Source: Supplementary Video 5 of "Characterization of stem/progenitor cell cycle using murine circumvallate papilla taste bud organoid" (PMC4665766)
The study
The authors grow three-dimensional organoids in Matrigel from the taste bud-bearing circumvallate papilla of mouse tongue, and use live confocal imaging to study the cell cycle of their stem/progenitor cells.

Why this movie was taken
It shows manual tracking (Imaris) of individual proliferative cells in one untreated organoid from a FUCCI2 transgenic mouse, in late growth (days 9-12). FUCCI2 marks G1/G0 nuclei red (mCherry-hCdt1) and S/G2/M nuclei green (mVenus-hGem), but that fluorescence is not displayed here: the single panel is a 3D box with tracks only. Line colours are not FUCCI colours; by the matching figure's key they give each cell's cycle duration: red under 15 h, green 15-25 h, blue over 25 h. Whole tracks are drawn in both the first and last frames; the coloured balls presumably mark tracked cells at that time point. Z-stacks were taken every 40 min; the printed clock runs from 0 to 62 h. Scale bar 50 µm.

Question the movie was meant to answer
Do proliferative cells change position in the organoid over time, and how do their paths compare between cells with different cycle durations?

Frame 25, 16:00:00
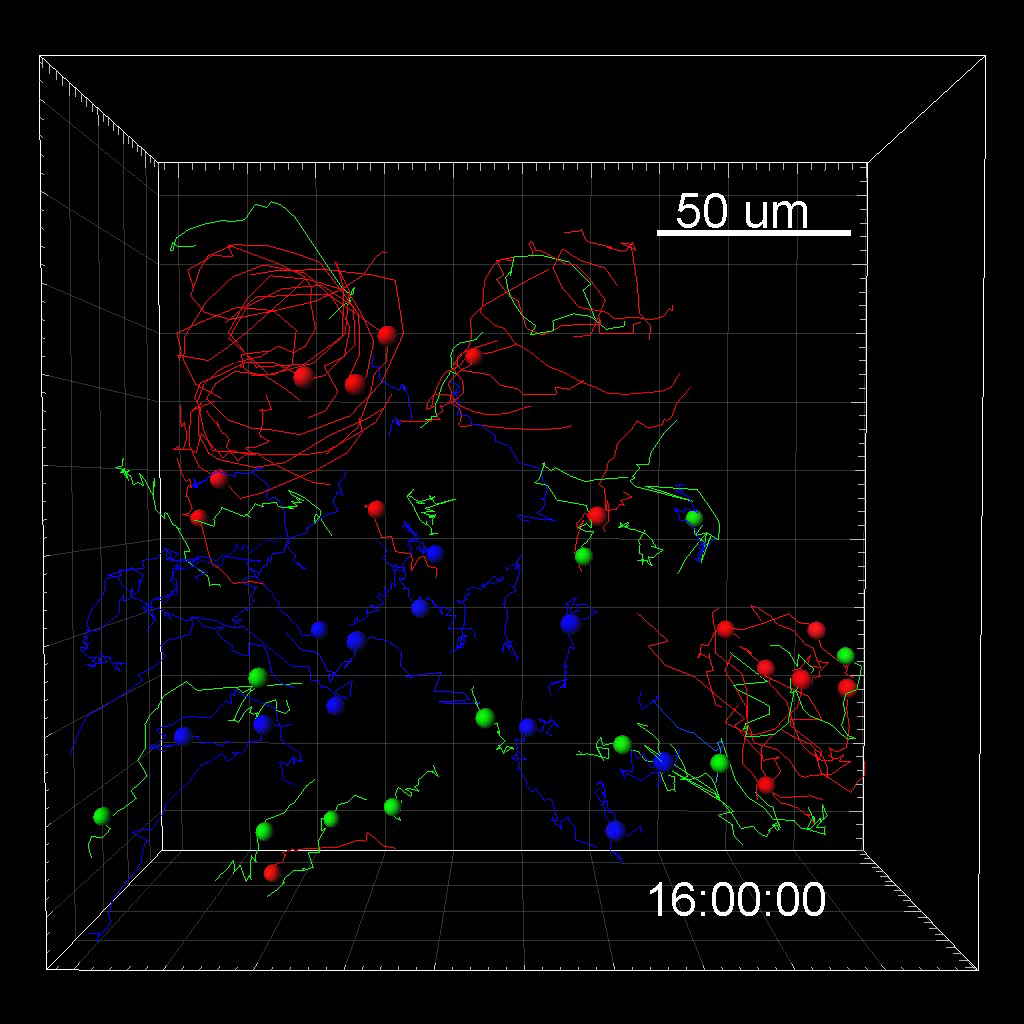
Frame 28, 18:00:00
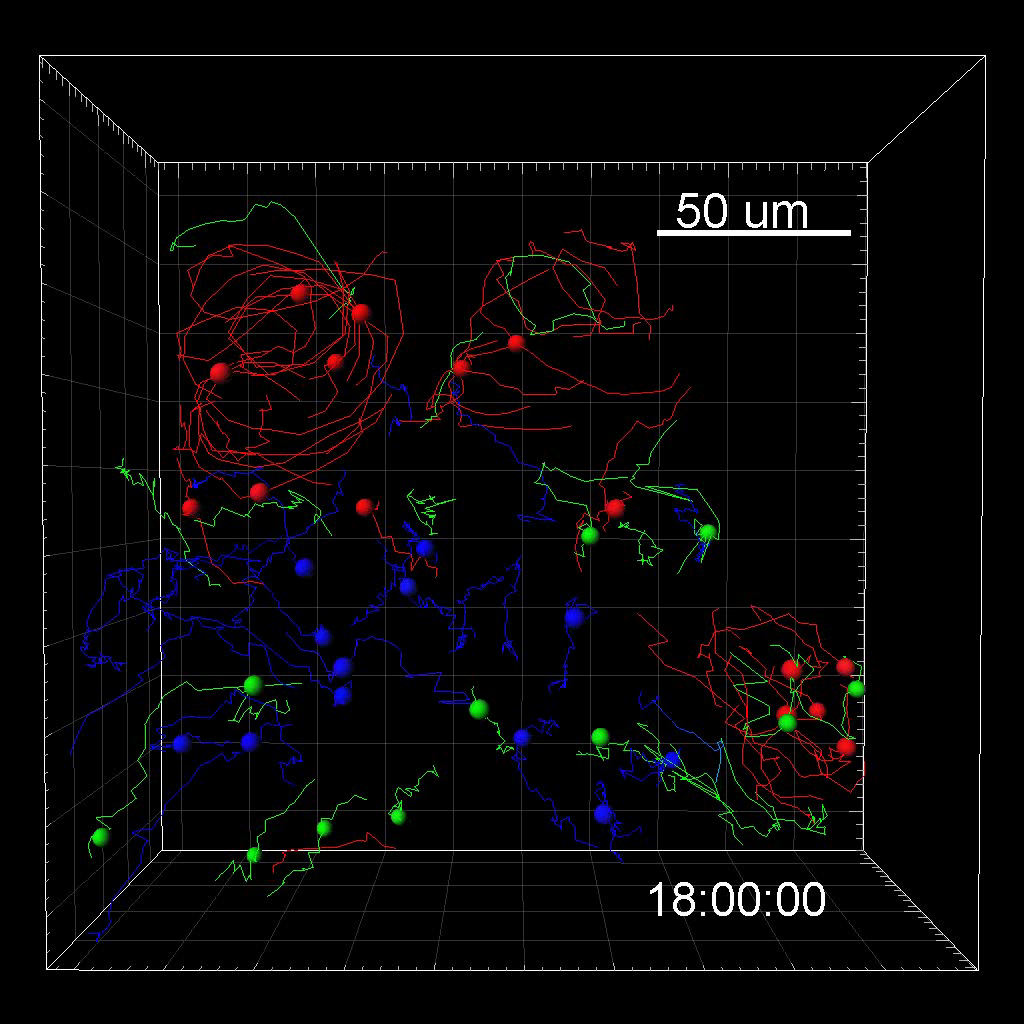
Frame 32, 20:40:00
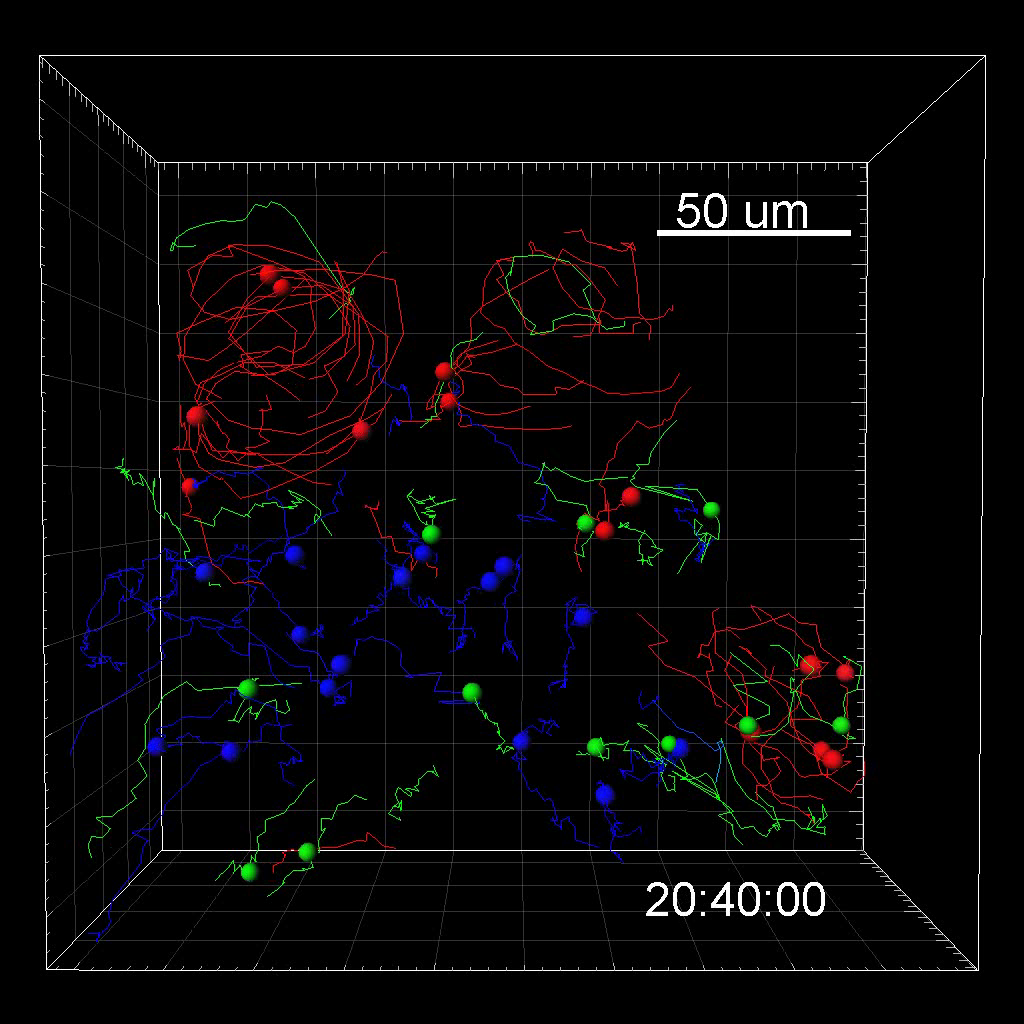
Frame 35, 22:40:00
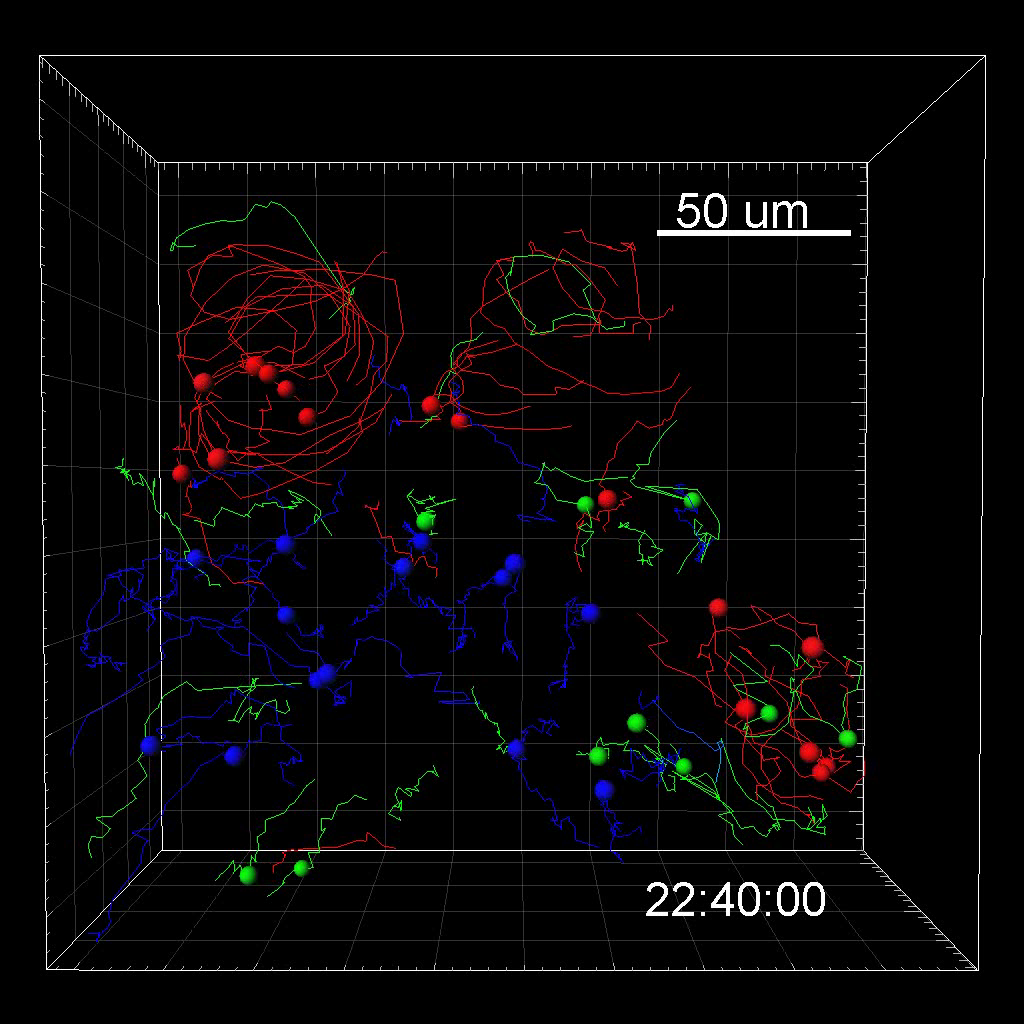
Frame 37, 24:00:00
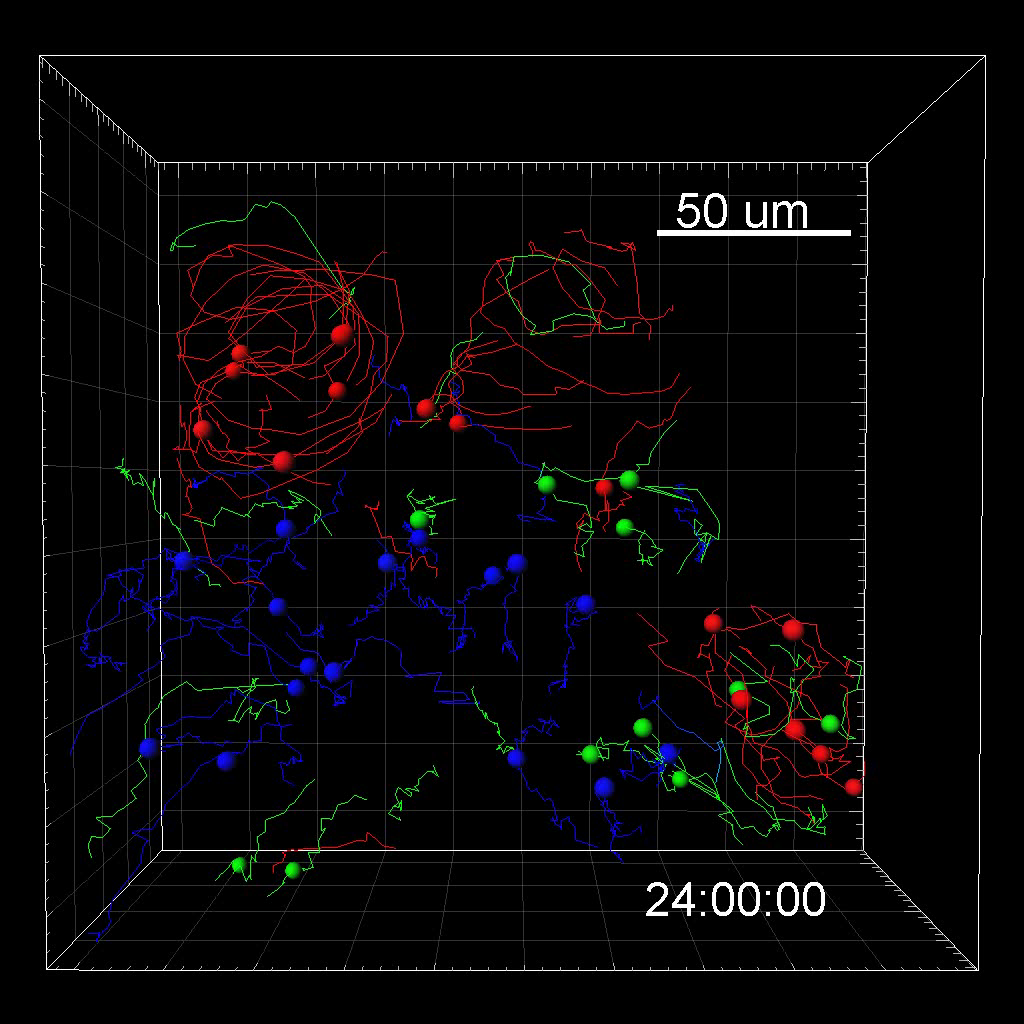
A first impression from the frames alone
A counter-stream moves clockwise around the outside of the counterclockwise nest, in all cycle classes. Seen: the nest's outer-left side descends and its bottom sweeps rightward, but cells just outside do the opposite for many hours. A short-cycle cell below the nest at 12:00 rises about 30-35 µm along the outer-left edge by 22:40. Around 15-17 h it passes within roughly 10 µm of a nest cell going down. A short-cycle cell at the lower edge moves leftward from about 28:00 to 36:40. A 15-25 h cell beneath the nest moves leftward about 35 µm between 24:40 and 49:20. Another marker of that class rises along the outer-left side from 26:00 to about 44:00. The notes treat these cells as a stray layer or a local slide. Together they look like a persistent partial sleeve opposing the core. Inference: it may be return flow from the rotating bud pulling on the body, or a second sheet crawling on its own. Expansion alone would move left-side cells outward, and does not readily explain their upward component. Main alternative: a tilted three-dimensional rotation whose near and far sides overlap in projection.

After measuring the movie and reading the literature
Tissue beside a spinning bud creeps backwards
In one growing taste organoid, tracked cells inside one round bud circle quickly anticlockwise, while seven tracked cells just below and to the left of it creep slowly the opposite way, for a cause that the movie cannot settle.

The tests that would settle the cause are missing. True 3D tracks were not available, so no rigid rotation could be fitted, and nothing reports force, adhesion or tissue boundaries. The one mechanism that could be modelled, smooth body growth, fits poorly. What follows is a description of movement in one bud of one organoid.

Four of the four cells named by the first reader move as stated. With three long-cycle neighbours, seven of seven cells examined below and left of the bud turn clockwise about its centre, and all three cycle classes are represented. Inside, fourteen of fourteen tracks with median radius under 32 µm have net anticlockwise motion, although near the centre, within 15 µm, only three of seven do so. The track movie aligns closely with the FUCCI2 recording, where the nest fills a spherical bud about 52 µm across and the opposing cells lie mostly in the tissue outside. Bud cells travel at 7-8 µm/h, the others at 1-3.

Nuclear flow from the raw recording agrees only in part. It opposes the bud at 40-50 µm on the lower left until about 37 h, but the ring closest to the bud is positive in several windows, and flow agrees with the tracks only moderately. Lower right is mixed, partly because cells of a second bud lie there. 'Partial and patchy' is accurate; 'sleeve' is not.

A tilted rotation seen in projection is unlikely, since bud cells of every apparent ball size turn anticlockwise, but the far-side track 60 stays ambiguous. The close pass between opposing cells is about 10 µm in projection only.

The best reading is that the bud turns on its own while neck and body tissue moves outward and leftward as the organoid enlarges. This is inference. Against it, three cells exceed the growth prediction by about 2-4 µm/h, a local residual persists near the tail of a spatial null, and outside tracks continue after growth has stopped. A return current driven by the bud is less likely because the two speeds do not vary together, yet the second bud gives mixed evidence rather than a clean negative. Active crawling of neck cells remains open.

Two other organoids show rotation without a clear counter-stream, from flow maps judged by eye. The paper plots the paths without direction. Rotating terminal alveoli are known in mammary organoids; opposed motion beside the bud is what remains, as a single example.

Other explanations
1) One tilted rigid rotation in projection: 0.08. Against: nest steps are anticlockwise in all five ball-size classes (84, 77, 85, 100, 100% from small to large; 2-4 tracks each) while opposing cells are outside the outline. For: track 60 has small, far-side balls (14.2 px) and ends at the nest's edge; no full 3D fit was possible.
2) Return flow driven by the bud: 0.12. Against: outside speed does not follow nest speed over six windows (nest 5.8, 8.8, 10.6, 7.1, 3.1, 2.2; outside -2.7, -0.6, -2.2, -1.6, -1.3, -1.9 µm/h); drag by adhesion would carry neighbours along (inference). For: local residual near the tail of the null; weak opposed flow at bud 2's lower left, 45-60 µm (-0.33, -0.22 at f25-46) and at its lower right in three windows (-1.0, -0.95, -0.76), although its lower left at 34-45 µm moves with the bud.
3) Independently crawling cells or sheet: 0.2. For: the three residuals above and persistence at f66-79. Against: PIV is patchy and track 81 nearby goes down-left.
4) Tracking, rendering or drift artefact: 0.05. Uniform drift cannot reverse within one bud; the linkage of fast cells at 40 min steps is not independently proven.

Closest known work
PMC10903482 (opened, passages) is nearest: alveoli at the ends of human mammary organoid branches rotate persistently, in either direction, while branch cells move back and forth. Same: a rotating terminal bud joined to tissue moving differently. Left as new: a rotating taste-organoid bud with neighbouring cells moving against it, in one bud of one organoid. PMC6514079 (not opened, abstract): whole chick intestinal organoids rotate. PMC9120158 (not opened, abstract): antiparallel streams in flat endothelium on grooves. PMC4665766 (source, opened): paths without direction. Whether bud-neck counter-motion is in print was checked by seven searches only.

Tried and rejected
Tilted rotation: disfavoured by ball size, not formally rejected. Bud-centre rise: subtracting it leaves the lower-left reversal. Affine or radial growth as the whole account: fits poorly. Whole-body rotation: curl near zero until f46, then anticlockwise (0.38 at f46-56, 0.25 at f56-66), so a late contribution is possible. Complete sleeve: not supported, PIV patchy and lower right mixed. Bud 2 as a clean negative: withdrawn, mixed; its PIV was also clockwise at f15-25 (-1.46). Absolute depth from ball size: not used, implausibly deep nest. PIV inside the bud: underestimates speed.

